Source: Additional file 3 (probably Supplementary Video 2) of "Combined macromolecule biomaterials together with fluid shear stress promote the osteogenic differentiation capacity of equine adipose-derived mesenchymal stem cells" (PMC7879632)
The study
The authors combine stem cells from horse subcutaneous fat with gelatin/collagen microcarriers (CultiSpher-S, "MC") or silica-collagen xerogel granules (B30, or B30 with strontium), and test viability, attachment, migration and bone-type differentiation, with and without mechanical stimulation.

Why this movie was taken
Cells and biomaterial were first cultured together for 4 days, static or in a rotating bioreactor. The complexes were then placed in a culture dish in growth medium, incubated for 1 h and filmed live. It is a single grey transmitted-light view (it looks like phase contrast) with no fluorescent marker. The methods give one image every 15 min for up to 72 h; the span of this file is not stated, and there is no clock or scale bar. The caption does not say which biomaterial or pre-culture is shown; the rounded shape suggests a microcarrier, but this is unsure.

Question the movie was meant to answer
Do cells attached to the biomaterial stay on it or leave it once in the dish, and if they leave, when, where and with what shape?

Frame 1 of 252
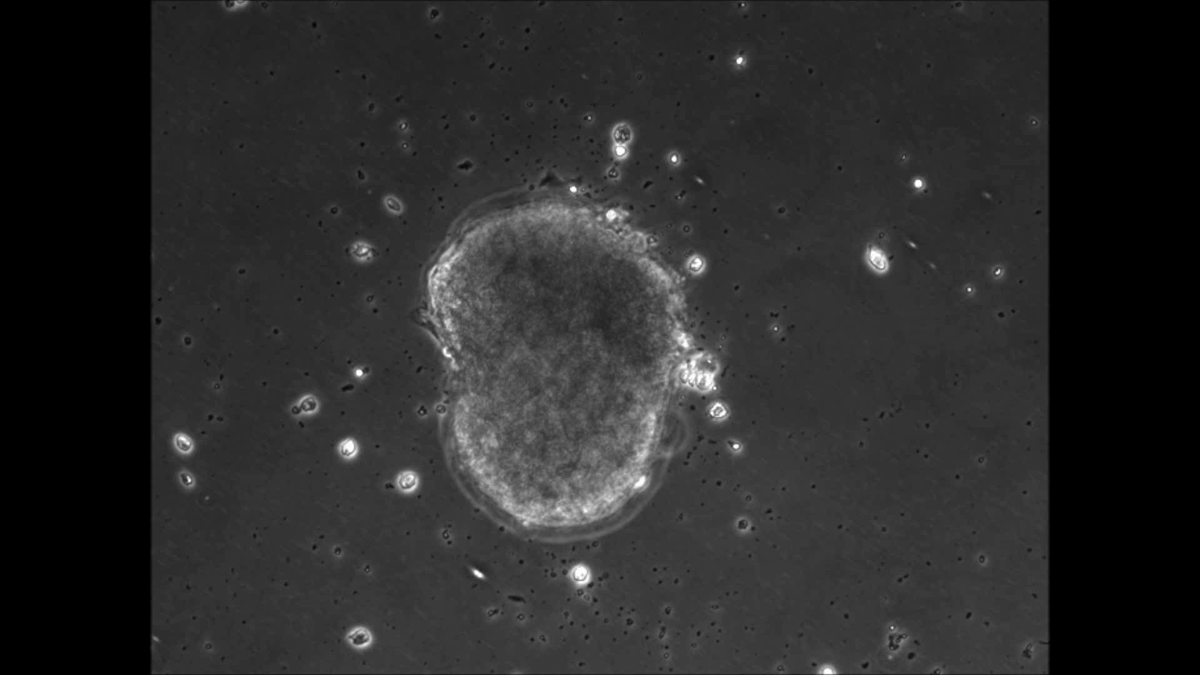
Mesenchymal stem cells from horse fat are anchorage-dependent: they grip collagen or gelatin through integrins, pull on it with actomyosin, and crawl by extending lamellipodia onto new adhesive surface. Here they have had four days to settle on a biomaterial, probably a porous gelatin microcarrier, and now rest on culture plastic, which serum and secreted proteins normally coat with adhesion ligands. The experiment asks whether the cells keep to their carrier or cross to the plastic, a choice that would show they are alive and motile and that the carrier can deliver them.

At this start, the complex is compact, and no clearly spread, spindle-shaped cell lies on the dish around it. Its two lobes with a waist suggest two carriers held together by cells and matrix, though one irregular carrier is possible. The dense body hides any cells inside; a thin layer along the rim probably includes flattened cells, and small pointed projections at the upper edge and on the flank by the waist may be the first contacts with the plastic. A clump of rounded, refractile cells clings to the opposite flank. The round bodies scattered nearby are probably shed cells, dying or not yet attached, among fine debris; one frame cannot tell which.

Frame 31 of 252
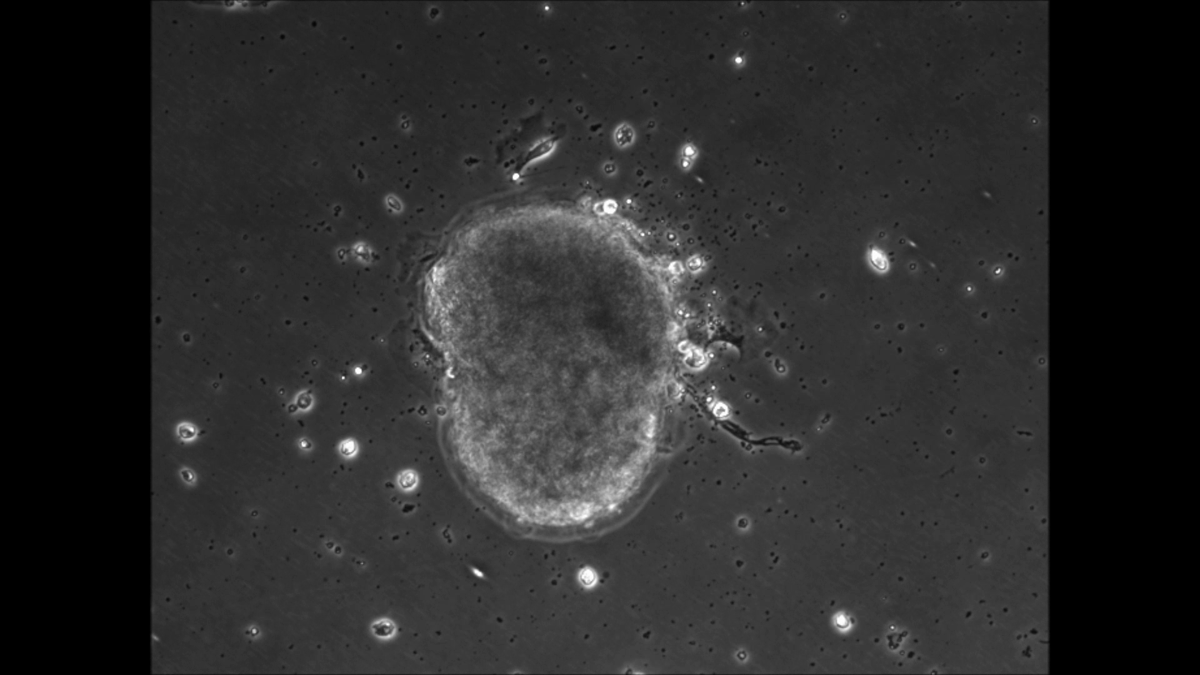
The first mesenchymal stem cell has moved off the carrier onto the plastic, showing that at least some cells are alive and motile. The upper-edge projection was indeed a foothold: it fanned into a broad, thin lamella while the body stayed stretched along the rim for most of the interval, then let go late. The cell now lies clear of the carrier, lamella outward and tail still dragging a small refractile body. This order suggests actin-driven spreading and new integrin contacts came first, and myosin pulling then released the rear. Each image is held for three frames, so at 15 min per image the crossing took about 2.5 h, and the final release fell between two successive images.

On the clump's flank, another cell put out a lamella early, largely withdrew it and is spreading again, probably because its grip is not yet stable. Dark, thin edges at the opposite rim may be further footholds. The long thread by the clump is probably a drifting fibre, not an outgrowth: it appeared earlier on the other side. Most scattered round bodies have not spread, so they are probably not viable.

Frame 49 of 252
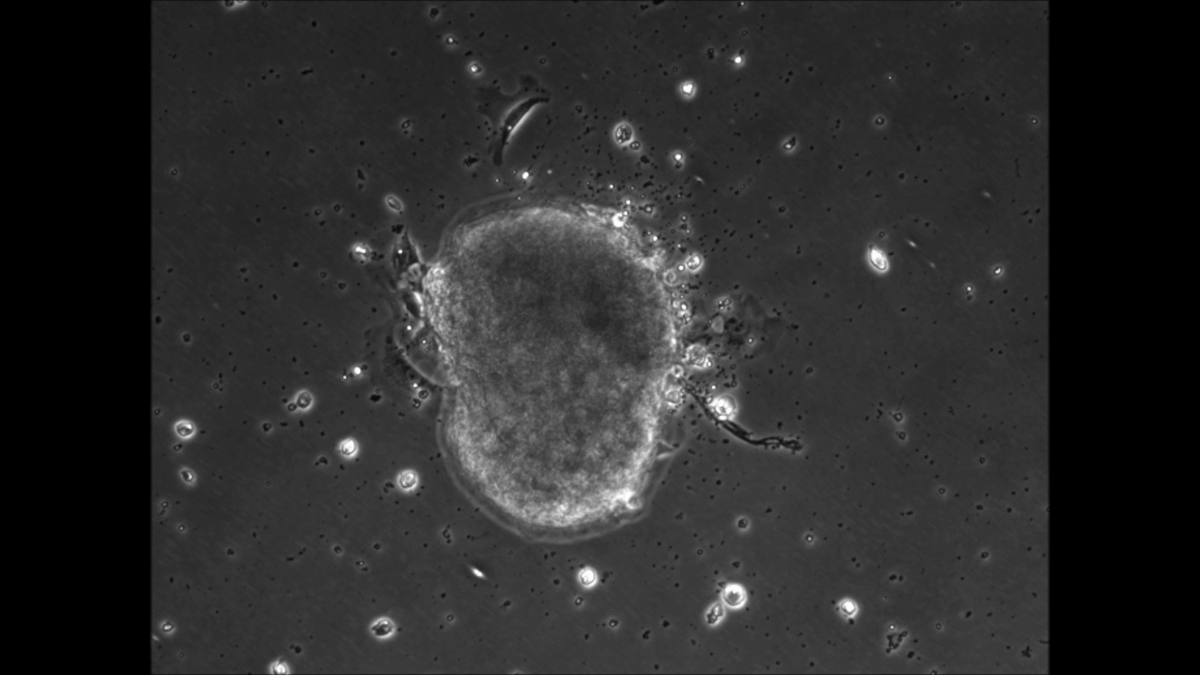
Migration off the carrier is now under way at several sites. Over about 1.5 h, the dark edges by the waist proved to be footholds: flattened cells have fanned onto the plastic, and by the end two or three bodies bulge from the rim, their rears still attached. The lowest has a smooth, curved edge, probably held taut by actomyosin between adhesions. These cells are still crossing, not free.

The first migrant left its refractile body behind about midway, then drew its body into a slim crescent behind a broad lamella pointing away from the carrier. Rear release seems to have let it polarise, although it travelled little. On the clump's flank, the hesitant cell has spread wide and thin, so its grip is probably now stable.

A bright knob appeared quite suddenly on the lower rim and persisted while the nearby edge straightened; a surface cell may have contracted or rounded up. A large round body that drifted in has settled without spreading.

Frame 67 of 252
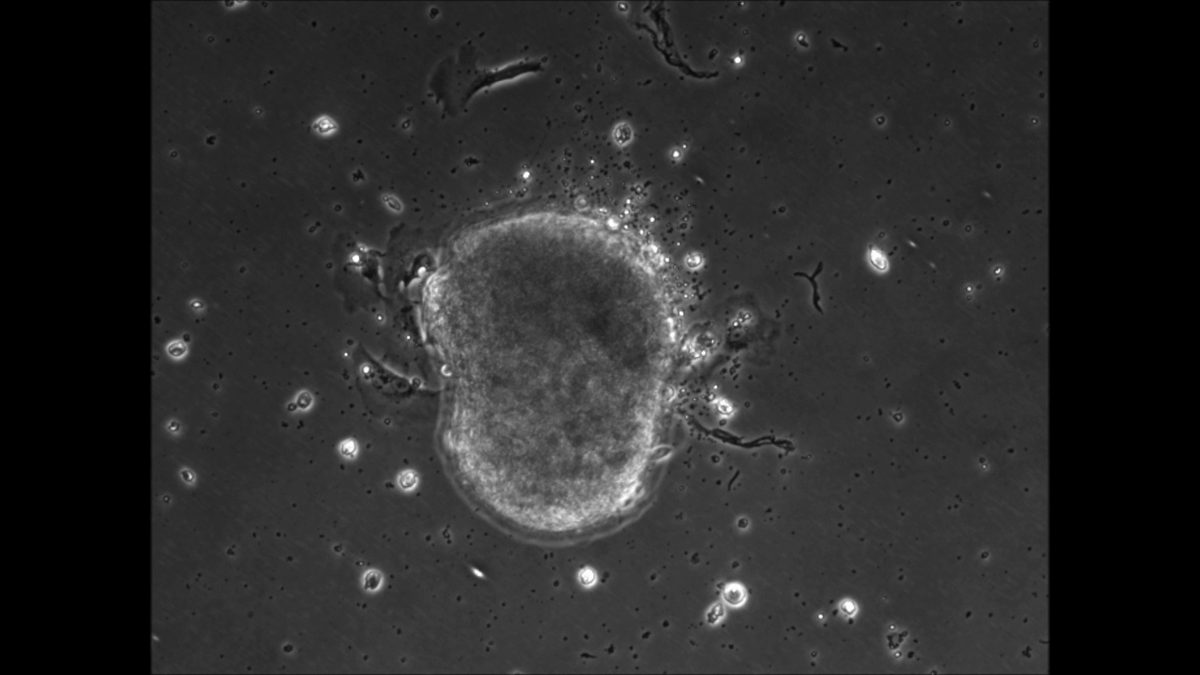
More mesenchymal stem cells are shifting their grip from carrier to plastic, at different stages of crossing. At the waist, the upper cell, still against the rim about 1.5 h ago, now lies spread a short way out, probably free, while another body bulges behind it. As it came off, it reached a round refractile body that had lain still off the shoulder since the start and drew up against it, so at least some of the granules on migrants are picked up on the way. The lowest cell has swung outward into a crescent, yet its rear still holds the rim. Its concave trailing edge and thin lamella on the far side fit myosin tension drawn between the new adhesions and an unreleased rear.

The first migrant moved little at first, then turned, flattened and travelled further from the carrier behind its lamella, so front protrusion and rear retraction are now coupled. The cell on the clump's flank stays spread without advancing far, so grip alone does not ensure departure.

The lower-rim knob has flattened, suggesting a temporary rounding. Similar threads came and went elsewhere, supporting debris, although the one by the clump has lodged.

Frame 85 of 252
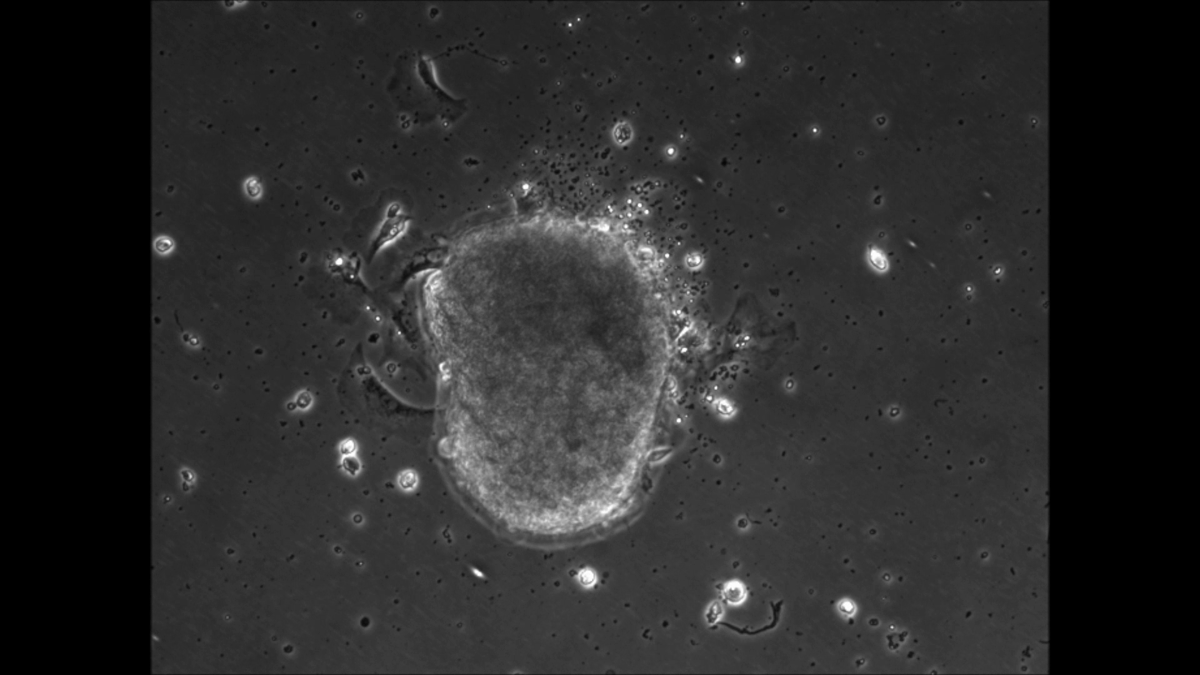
Departure from the waist has become sequential. The body that was bulging behind the first spread cell kept its grip at first, then came off the rim between two images 15 min apart. It drew into a bright spindle and over the next hour edged outward behind a thin lamella. The abrupt exit after slower foothold-building again fits myosin-driven rear release as the limiting step. Another cell now reaches out from the rim it vacated, so the carrier probably holds a reserve of motile cells. A small dark foothold has also appeared late at the upper edge, near where the first migrant left.

The first waist cell has moved a little further out with its refractile body, trailing a long tail. The lowest cell broadened its lamella, but its taut arc remains tethered to the rim.

The first migrant pulled in its long tail, turned and travelled further, leaving a thin line behind, probably a retraction fibre. On the clump's flank, the spread cell has extended its lamella without leaving.

The lodged thread is gone, confirming debris. The new pair of round bodies below the waist formed when one drifted in, not by division.

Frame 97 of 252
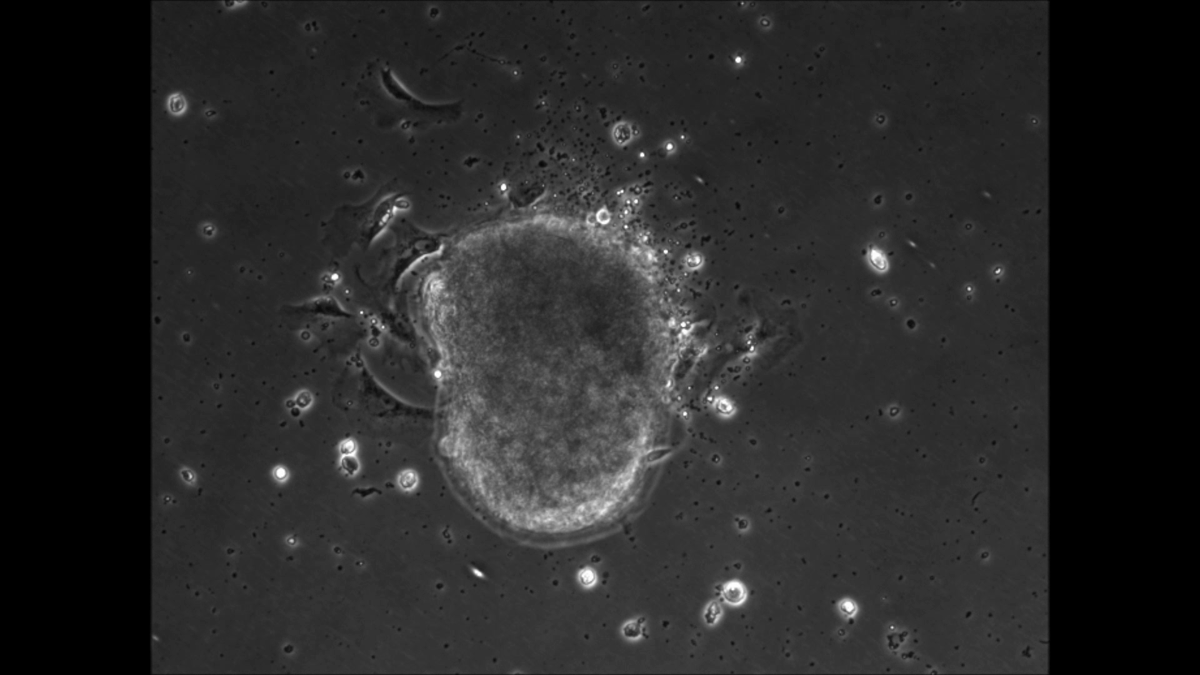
The carrier is still supplying cells to the plastic, and those already off are reshaping more than travelling. At the rim vacated by the waist spindle, the follower fanned out a broad, thin lamella over about 1 h. From about midway, its rear became a bright, concave arc still joined to the rim, suggesting myosin tension is building before release. The foothold at the upper edge, near where the first migrant left, widened from a small triangle into a dark fan.

The first waist cell pulled in its broad lamella and became compact midway, then sent a narrow process outward, leaving behind the refractile body it had carried. This contraction and re-extension suggests it dropped one set of adhesions and repolarised. The spindle widened its lamella but barely advanced, and the lowest cell remains tethered.

The first migrant moved on as a taut crescent, its lamella now leading sideways around the carrier, so its path is not simply outward.

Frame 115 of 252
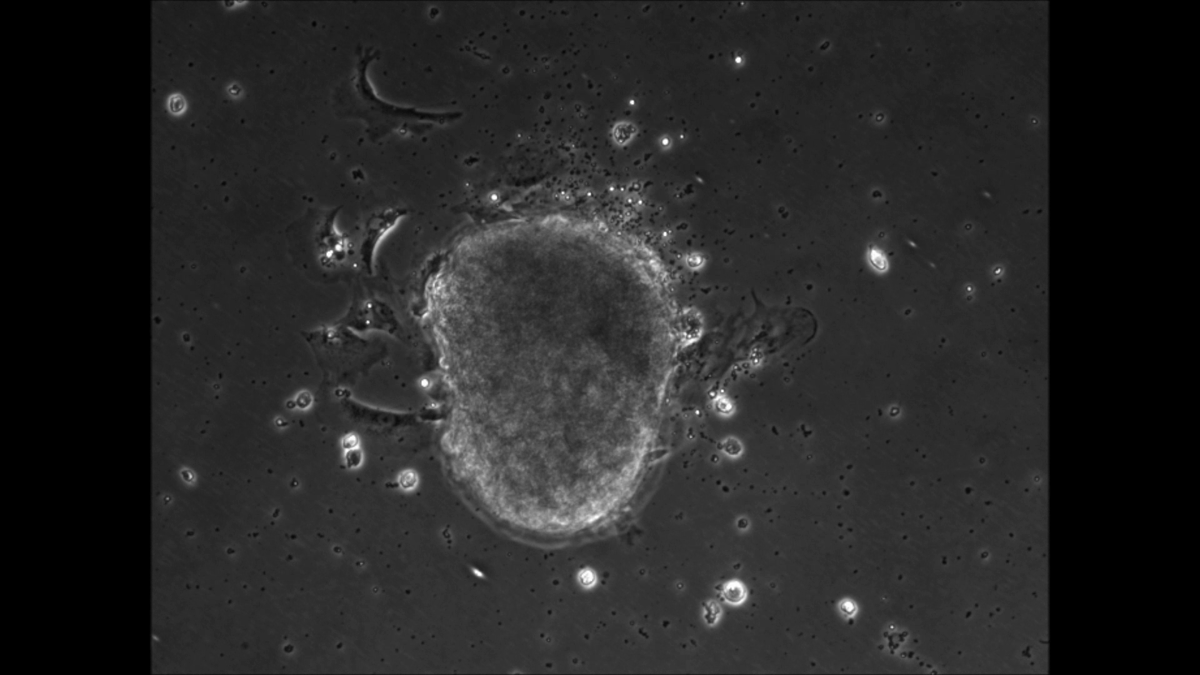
Release from the carrier has produced two more free cells at the waist over about 1.5 h. The follower kept its bright arc joined to the upper rim while its rear stretched into a long tail. It then came off between two images 15 min apart as a taut crescent, again fitting slower foothold-building followed by rapid myosin-driven detachment. A granular cell lying between the rim and the first waist cell also crept outward. Both the granular cell and the first waist cell now lie close together and spread, though a boundary between them is hard to trace.

Attachment is still being remodelled. The lowest cell lost its outer upper arm early and collapsed from an arc into a narrow band, yet its rim tether held. The spindle elongated, reached the refractile body the first waist cell had dropped, and drew in around it late, so its granules are partly collected.

The first migrant lengthened and widened its lamella with little travel. At the upper edge, the foothold cell drew its dark body off the rim about midway and flattened just outside it, with a second thin body appearing along the rim late. A small dark fan also began to spread at the lower pole. On the clump's flank, the spread cell advanced a broad, rounded lamella without clearly leaving.

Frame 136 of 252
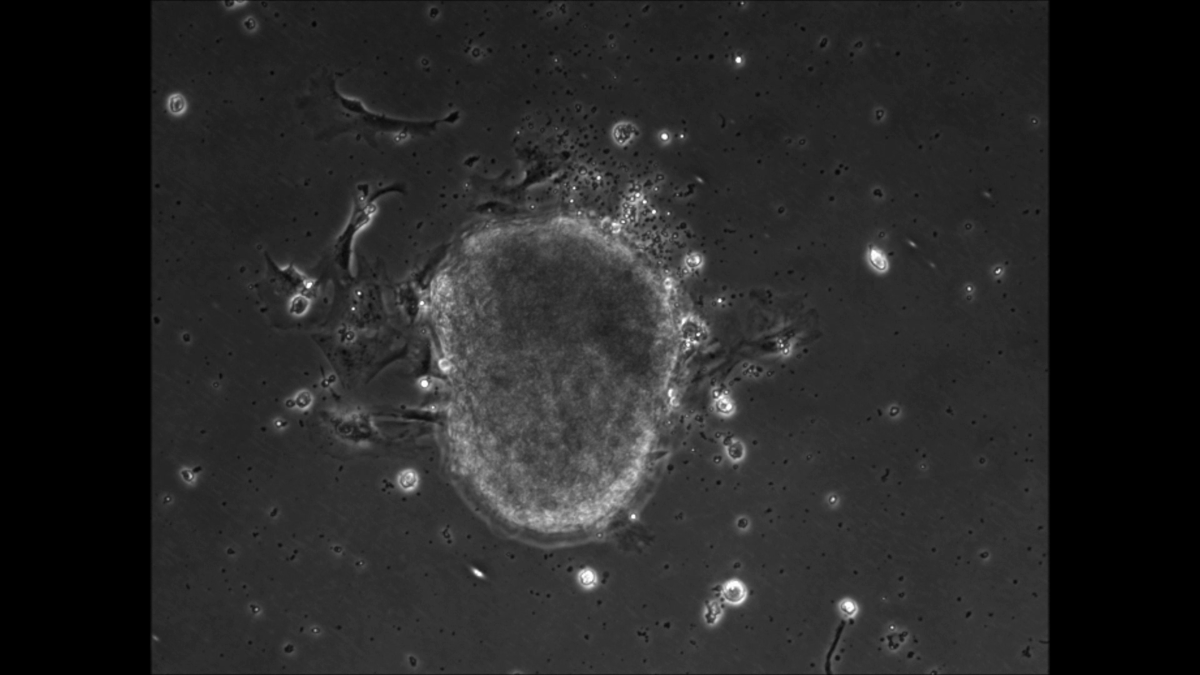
Outgrowth from the waist is becoming a small colony as cells keep leaving and spread into the gaps. Over about 1.75 h, another granular cell flattened from the upper shoulder onto the plastic. The first waist cell and its granular neighbour broadened back toward the carrier, nearly touching the newcomer. The follower stretched from a crescent into a branched spindle. The contracted spindle cell re-extended and moved outward, so the contraction was probably repolarisation rather than lasting stress.

The lowest cell still holds the rim by taut strands. At its outer end, where a bright round body had drifted in and settled, a ring of that size now shows within granular material, so the cell has probably crept over or under the body. The body's former partner drifted up against the spindle cell.

At the upper edge, the flattened cell condensed into a distinct dark body off the rim. On the clump's flank, the cell lost its rounded lamella early, and its dark body now lies further out, but strands still trail toward the carrier, so departure is not complete. The first migrant mainly shortened one arm.

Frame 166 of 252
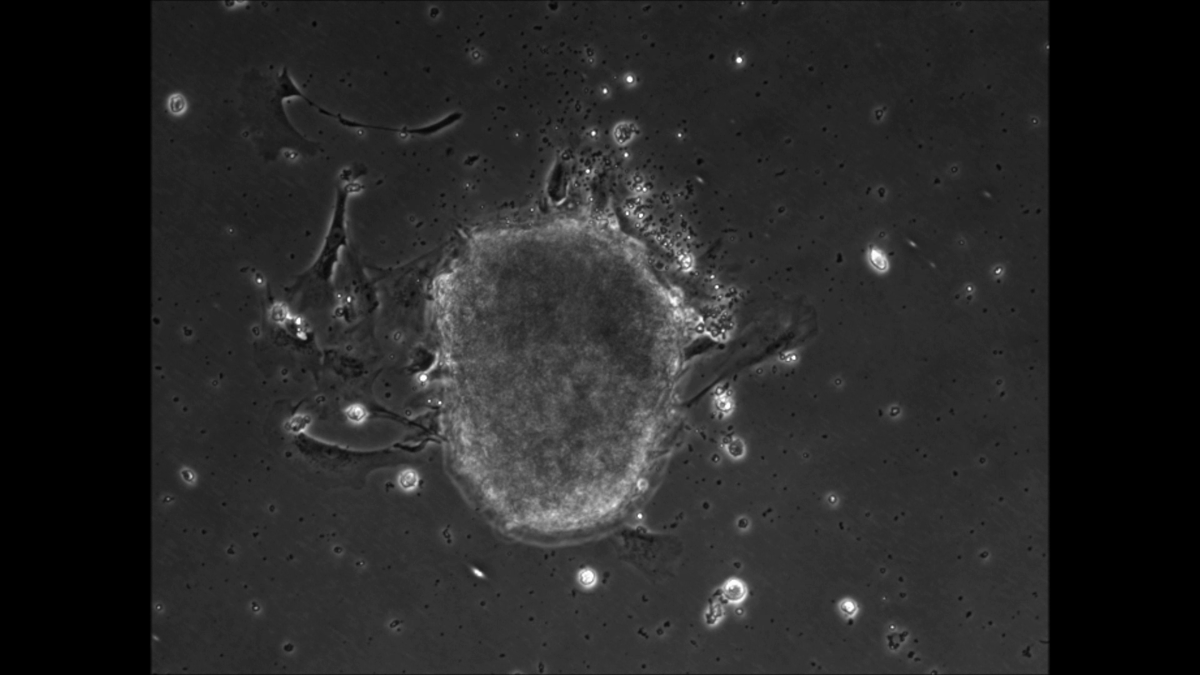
The complex is now pulling at more of its edge, and outgrowth is no longer confined mainly to the waist and upper edge. Over about 2.5 h, the dark fan at the lower pole widened onto the plastic as a foothold, and another dark body emerged late at the waist rim. The carrier's rounded upper outline became straighter and more angular, probably because surface cells and their anchors pull on a deformable core.

Rear release remains a bottleneck even for a free cell: the first migrant advanced its lamella while its tail end stayed put, drawing the middle into a thin strand between the moving body and a stout, stationary rear piece. The follower withdrew its hooked arm and straightened into a taut spindle.

At the lowest cell, one strand thickened and brightened, and the ring within it then stood out as a bright sphere as the cell slid sideways away. This is probably the drifted-in body exposed again, rather than a cell rounding for mitosis. The cell's outer tip also gathered a pair of round bodies that had lain still beside it. The other strand bowed into an arc with a thin lamella.

On the clump's flank, a broad sheet is still joined to the rim by straight strands. The upper-edge cell repositioned along the rim rather than leaving.

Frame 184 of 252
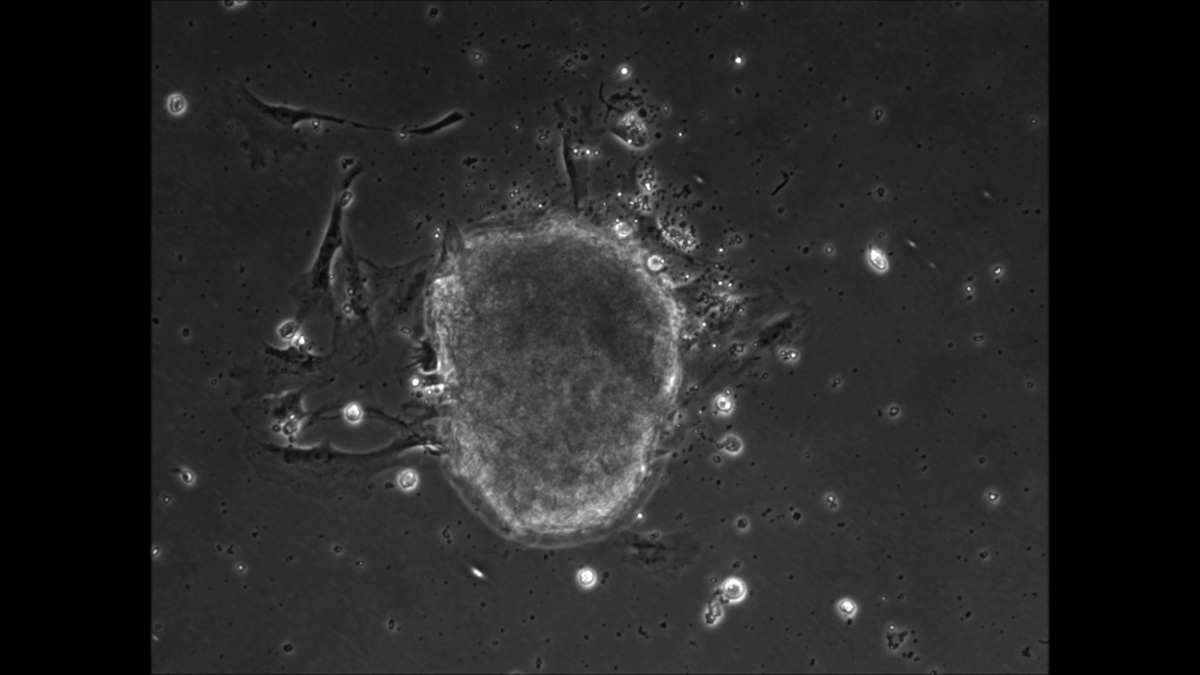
The upper edge has become a second exit route, and one departure there was fast. As the first cell there stretched into a spindle with its foot still on the rim, a second beside it lengthened away from the carrier over about 30 min, then thinned to a strand. Between the last two images, 15 min apart, that strand vanished and the body closed around a round granular body that had lain unmoving further out since the start. This again fits slower pulling followed by abrupt rear release.

On the clump's flank, the rim drew inward and rounded, opening a gap to the debris, while the straight strands to the spread sheet faded. Broken or released anchors could let the carrier recoil, leaving the sheet largely free. Small round bodies on this rim may be rounded surface cells.

A spike, probably a new foothold, lengthened at the upper shoulder. The bright sphere by the lowest cell stays unchanged after 2.5 h, which argues against mitosis. The refractile pair came off the lowest cell's tip, and a spread waist cell contracted into a dark triangle, moved to the pair within about 30 min and took it up, so two bodies there are cargo rather than daughters. The first migrant extended a new outward tip, but its tail stayed anchored.

